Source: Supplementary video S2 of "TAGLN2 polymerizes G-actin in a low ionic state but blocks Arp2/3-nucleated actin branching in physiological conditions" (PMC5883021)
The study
The authors examine how TAGLN2, a small actin-binding protein of the transgelin family, acts on actin. They use purified proteins in low-salt buffer (G-buffer) and in high-salt buffer (F-buffer), and also study cells.

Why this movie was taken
It is one of four matched movies of purified actin, with or without TAGLN2, in low or high salt. This one is the low-salt condition with TAGLN2. There are no cells. The signal is non-muscle actin (0.2 µM) labelled with the fluorescent dye Atto488, shown in grey; brighter means more labelled actin. TAGLN2 (0.4 µM) is unlabelled and was pre-incubated with the actin monomers before G-buffer was added. The coverslip is coated with NEM-myosin II, which holds actin at the surface. Low salt normally keeps actin as monomers. The text calls this movie set confocal; related figure panels used TIRF. Single round field, one frame about every 10 s, clock from 0 to 24 min 50 s. Scale bar 2 µm.

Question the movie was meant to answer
What, if anything, happens to the labelled actin over time in low salt when TAGLN2 is present, and if structures appear, what are their shape, number and behaviour?

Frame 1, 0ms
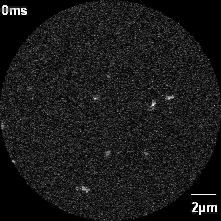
Purified non-muscle actin is being tested here for its ability to assemble when the salt conditions should prevent it. Actin normally polymerizes in two steps: monomers must first form an unstable nucleus of about three subunits, and then the filament elongates, mainly at its barbed end. Salt, especially magnesium, helps by binding actin and screening the repulsion between its acidic subunits. In G-buffer that help is missing, and 0.2 µM actin is far below the concentration needed to assemble by itself. TAGLN2, at two molecules per actin, is the variable. It probably could help if its basic regions offset actin's negative charge or bridge neighbouring subunits. NEM-myosin II, which cannot cycle normally, tethers any filaments at the coverslip, where their labelled subunits would show as lines.

At time zero the actin appears to be almost entirely unassembled: Atto488 signal is weak and diffuse across the field, and no filaments are resolved. Fewer than a dozen compact clusters, roughly 0.3–1 µm across, already sit at the surface. They may be short oligomers seeded during pre-incubation with TAGLN2, but clumped or adsorbed actin would look the same. Growth into linear structures would favour seeds; unchanging spots would favour inert aggregates.

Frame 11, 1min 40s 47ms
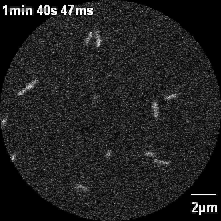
TAGLN2 and actin are now giving rod-like filaments or small bundles in a buffer that should keep actin monomeric. At least five rods about 1–2 µm long have appeared, the longest near the left edge. Two of the starting clusters, right of centre, have become rods, which favours assembled actin over inert clumps there. Other clusters, including one near the centre, stay compact, so those remain ambiguous.

Growth alone probably cannot explain the speed. In the matched high-salt movie, actin at the same 0.2 µM adds only about 0.45 µm in this time, yet here a rod over half a micrometre long appears near the top within about 10 s, a second joins it by 50 s, and one over 1 µm long appears at lower right between 1 min 30 s and 1 min 40 s. Filaments formed in solution are probably being captured by NEM-myosin, or tethered ones are swinging down onto the surface; one starting cluster changes from a dot to a rod within 20 s, as a swinging filament would. End-to-end joining of oligomers could also contribute. In the matched low-salt movie without TAGLN2 the surface is still empty at this time, so TAGLN2 probably permits the assembly, although each condition is a single field.

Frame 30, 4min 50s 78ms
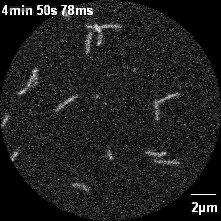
Actin is still assembling in low salt, and two processes now separate. Some filaments reach the surface ready-made: one about 3 µm long appears across the two upper rods by 2 min 10 s, and another of about 2 µm lands left of centre between 4 min 20 s and 4 min 50 s. Such jumps fit capture from solution by NEM-myosin.

Tethered filaments also lengthen gradually. The lower-right pair and the upper-left rod each gain roughly 0.7–0.9 µm in just over three minutes, about 0.25 µm/min. In the matched high-salt movie, filaments from the same 0.2 µM actin lengthen at about 0.27 µm/min, so with TAGLN2 low salt no longer slows elongation. Published barbed-end constants on NEM-myosin (11 subunits per µM per second on, 1.6 per second off; PMC4375888) would give only about 0.1 µm/min, so subunit loss may be slow in both conditions. A compact cluster below centre becomes a short rod, while the central spot does not.

The T- and V-shaped contacts look like overlaps or meetings; no branching protein is present. One upper filament bends sharply where it meets another, which could reflect tethering or TAGLN2 crosslinking.

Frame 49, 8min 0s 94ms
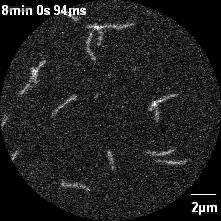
Elongation now dominates: tethered actin filaments keep growing in low salt, and no new long filament clearly arrives. Growth is strongly one-sided. The upper horizontal filament, the upper-left structure and the bottom filament each extend by about 1 µm from one end while the other stays nearly fixed, and both lower-right filaments gain roughly 0.7–0.8 µm at the same end. These steady gains, about 0.2–0.3 µm/min, make gradual settling less likely and fit subunit addition at barbed ends, although polarity is unmarked. The rod below centre lengthens similarly, roughly doubling.

With the filament number nearly constant, most new polymer goes into existing filaments; nucleation probably remains rare. TAGLN2 may be supporting addition or limiting subunit loss.

Growth is uneven: the short upper filament and the lower arm of the V barely lengthen, perhaps because their growing ends are blocked or hidden at junctions. The V's other arm grows past the vertex, supporting overlap rather than branching. Growing tips that curve suggest flexible segments held at scattered tethers.

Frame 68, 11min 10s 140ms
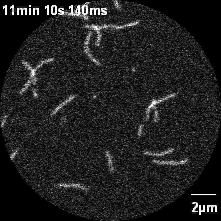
Actin assembly continues in low salt but is now uneven. The long curved filament gains about 0.5 µm and two arms at upper left gain about 0.7–0.8 µm. In contrast, both lower-right filaments, the bottom filament and the rod below centre stop one after another between about 8 and 9 min 30 s, and the upper horizontal filament stops by about 10 min after gaining 0.5 µm. Since nearby filaments share the monomer pool, depletion alone is unlikely. Occasional barbed-end pauses are known for filaments on NEM-myosin (PMC4375888); tethers, photodamage or some TAGLN2 effect may be pausing ends here, and the clustering of the stops hints at a shared trigger such as accumulated light.

The upper-left structure resolves into at least two crossing filaments. One of the growing arms emerges gradually and reaches roughly 1 µm, while a segment shows on the opposite side after about 9 min, supporting overlap rather than branching.

At the V, the arm past the vertex first extends slowly; then, after 10 min 10 s, an aligned segment appears beyond a gap. Total reach increases too fast for monomer addition, so it is probably a captured filament or a loose stretch settling. A filament also advances into view from the top margin at about 0.2 µm/min, a growth rate rather than a landing.

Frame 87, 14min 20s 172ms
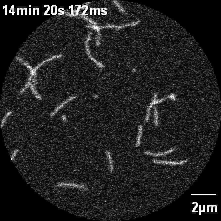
Actin still assembles after 14 minutes in low salt, but only at some filament ends. At upper left, three of the four arms lengthen by about 0.3–0.8 µm while the fourth stays put. The separate segment below the V gains about 0.9 µm, near 0.3 µm/min, so the free monomer pool is not exhausted. Its tip swings aside and back, fitting a loosely tethered growing end.

The lower-right pair, the bottom filament, the rod below centre and the upper horizontal filament all stay stalled. Their stalled tips hold their positions, so these ends are probably paused or blocked rather than disassembling; TAGLN2 could be slowing subunit loss. Stalling can be reversed: the lower arm of the V, unchanged since about 3 min, starts to lengthen at its free end near 13 min and has parted from the vertex by 14 min 20 s. That separation shows that the V was a contact between filaments and not a branch.

A short extension also emerges beyond the vertex by about 13 min 20 s, and a separate short segment appears at the outer tip of the V's upper arm from 13 min 30 s. At upper left, two filaments seem to share a short stretch before diverging, compatible with TAGLN2 crosslinking or simple overlap. A filament from the top margin reaches the horizontal one, probably by growth plus settling, and a new short spot stays compact below the left-hand rod.

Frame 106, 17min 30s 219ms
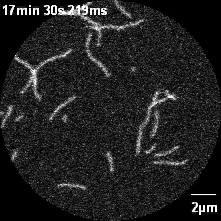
Low-salt actin keeps elongating at selected ends, but now one filament also appears to break. At upper left one arm gains about 0.9 µm while the two lower arms stay nearly fixed; the long curved filament gains about 0.8 µm before stopping near 17 min. At 0.25–0.35 µm/min, growth has not slowed, so monomer remains available. The bottom filament and the rod below centre stay stalled.

The upper filament of the lower-right pair shows a gap at 15 min 50 s that persists from 16 min 10 s, and its shorter piece then swings away. That movement favours real breakage over a stretch lifting from focus. Probable causes are photodamage or bending strain between myosin tethers; severing by TAGLN2 cannot be tested here. The longer piece, stalled since about 8 min, resumes growth at its far end at about the same time and gains 0.4 µm, so the two events could share a cause such as released strain. The detached lower arm of the V also gains about 0.9 µm, and the left-of-centre rod restarts near 17 min.

At the V, the gap closes within about 30 s, too fast for subunit addition alone, favouring a loose stretch settling or two ends joining. The short segment at the upper arm's tip swings across to the extension beyond the vertex, closing a small loop by overlap or crosslinking. A short rod also appears near the left edge, so new filaments still arrive or form.

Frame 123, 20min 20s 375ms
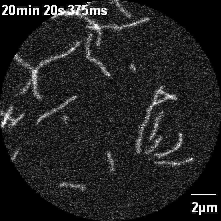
More stalled filament ends start growing again, so at least some were paused rather than permanently capped. The longer piece of the broken lower-right filament, already growing again, gains another 1 µm and curves round. Its lower neighbour, still for about ten minutes, restarts near 18 min 40 s and gains about 0.5 µm, and the upper horizontal filament, creeping since about 15 min, speeds up after 19 min and also gains about 0.5 µm. The upper-left arm, left-of-centre rod and short rod near the left edge add roughly 0.7–1 µm. At up to about 0.45 µm/min, monomer is still not limiting, whereas the bottom filament and rod below centre remain stalled. The restarts are staggered, which argues for separate blocks at each end rather than a change in the whole solution.

The short fragment from the earlier break roughly doubles, mainly at the end facing the break. Because its parent also grew toward that side, breakage probably exposed a fresh barbed end, creating another site for assembly without nucleation.

The long curved filament shows a gap at its bend by 19 min 50 s, then a sharp kink at the same place. It may have broken with its pieces still touching, or briefly lifted from the surface. The left-of-centre rod straightens as it grows, consistent with a loosely tethered tip relaxing.

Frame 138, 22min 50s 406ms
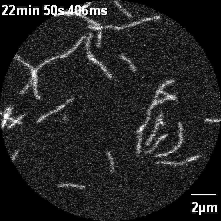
Actin elongation is still vigorous after nearly 23 minutes in low salt, with no sign that the monomer pool is running out. The extension beyond the V gains about 1 µm, and the longer piece of the broken filament and the upper horizontal filament each add about 0.8 µm. These rates, roughly 0.3–0.45 µm/min, match or exceed the 0.2–0.3 µm/min of early growth. The V's new tip first grows straight, then bends aside, as expected of a flexible end between sparse tethers.

A compact spot right of the long curved filament, present since about 5 min, lengthens from about 0.6 to 1.7 µm, mainly at one end, so it was probably a growth-competent short filament held back for some 15 minutes. By contrast, a filament over 1 µm long appears at the right edge within 10–20 s, which favours capture or swinging into view.

The bottom filament, the rod below centre and now the left-of-centre rod barely grow, so pausing remains specific to individual ends. The V's long arm develops a sharp bend, perhaps at a myosin tether or a weak end-to-end join. The fragment from the earlier break also keeps growing, supporting its role as an additional assembly site, and a short hooked segment appears at the upper end of the detached V arm beside it.

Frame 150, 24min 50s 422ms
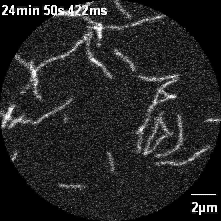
Actin is still assembling at the end, nearly 25 minutes into low salt, both by elongation and by arrival of ready-made filaments. The lower filament of the lower-right pair gains about 1 µm, partly as its loose tip settles, and the longer piece of the broken filament and the short filament near the long curved one each add about 0.7 µm. At 0.3–0.5 µm/min, growth is as fast as or faster than the 0.27 µm/min seen in the matched high-salt movie at the same actin concentration, so monomer is not limiting.

The rod below centre remains stalled but intact. The bottom filament has slowly lost about 0.4 µm since 10 min, mainly from the end opposite its former growing tip. That is about 0.025 µm/min and would fit slow subunit loss from a pointed end, which needs more than 0.2 µM actin to grow, though the edge is noisy.

A curved filament over 3 µm long appears beside the V's upper tip in the very last frame, far too quickly for elongation, so it was probably captured by NEM-myosin, but no later frame shows whether it stays.

Growing tips now meet neighbours: the long upper-left arm reaches the long curved filament by 23 min 10 s, a hooked tip reaches the earlier-break fragment, and the left-edge rod reaches the left-of-centre rod. The resulting network could arise by overlap, annealing or TAGLN2 crosslinking. The matched low-salt movie without TAGLN2, which runs to 19 min 30 s, shows only one compact spot, so TAGLN2 probably enables this assembly.

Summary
Actin polymerizes by slow nucleation followed by faster subunit addition, mainly at barbed ends. In low salt, 0.2 µM actin should stay monomeric, but with TAGLN2 it assembles here for nearly 25 minutes. At time zero the field holds only a few compact clusters, some of which later become rods. By 1 min 40 s rods of 1–2 µm are present, several having appeared too fast for elongation, so NEM-myosin probably captured filaments formed in solution. By 4 min 50 s about a dozen filaments are visible. From about 5 to 8 min growth is mostly gradual and one-sided, at 0.2–0.3 µm/min. Between about 8 and 10 min several ends stall while neighbours continue. One filament breaks near 16 min, and stalled ends restart one by one between about 13 and 20 min. Late growth reaches 0.3–0.5 µm/min, so monomer is not exhausted. By 24 min 50 s just over twenty filaments are present, the longest over 6 µm, and several touch or cross.

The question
Labelled actin forms filaments or thin bundles in low salt with TAGLN2 present. They are straight to curved, unbranched as far as can be judged, and rise from none resolved at 0 min to about a dozen at 4 min 50 s and just over twenty at 24 min 50 s. They lengthen, pause, occasionally break and meet neighbours; none clearly disassembles, though the bottom filament slowly loses about 0.4 µm. The movie answers this clearly, best shown by those three frames. The matched low-salt movie without TAGLN2 shows no filament, only one compact spot from about 13 min 30 s until it ends at 19 min 30 s, which supports attributing assembly to TAGLN2. Each condition is one field, so repeats are needed, and residual salt carried in with TAGLN2 should be excluded. Mechanism is only partly addressed: nucleation in solution is inferred, and crosslinking cannot be separated from overlap. Filaments here lengthen at about the same early rate as in the matched high-salt movie without TAGLN2 (about 0.27 µm/min), but they are fewer late on.

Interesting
Individual ends stall and restart while neighbours grow. The upper horizontal filament stops at about 10 min, creeps from about 15 min and speeds up after 19 min; the lower arm of the V waits from about 3 to 13 min; the rod below centre stays stalled. Occasional barbed-end pauses are known on NEM-myosin (PMC4375888), but these last many minutes. This could mean reversible blocking by tethers, photodamage or TAGLN2. The behaviour is fairly certain, its cause is not. Varying light dose, myosin density and TAGLN2 concentration would test it.

The filament broken near 16 min gains a growing fragment, mainly at the end facing the break, and its long-stalled tip restarts at about the same time. Breakage may multiply growing ends without nucleation, and may release strain. Confidence is moderate, from one event. Deliberate laser cutting, with capping protein to block barbed ends, would test it.

Growth is not slower late than early, and in several filaments it is faster (about 0.26 µm/min early, 0.3–0.5 µm/min late). Perhaps little of the pool is consumed, or TAGLN2 slows subunit loss; evaporation raising salt or protein concentration is an alternative. Confidence in sustained growth is high, in acceleration moderate. Kymographs of many filaments in a sealed chamber, then washout of monomer with and without TAGLN2, would separate these.

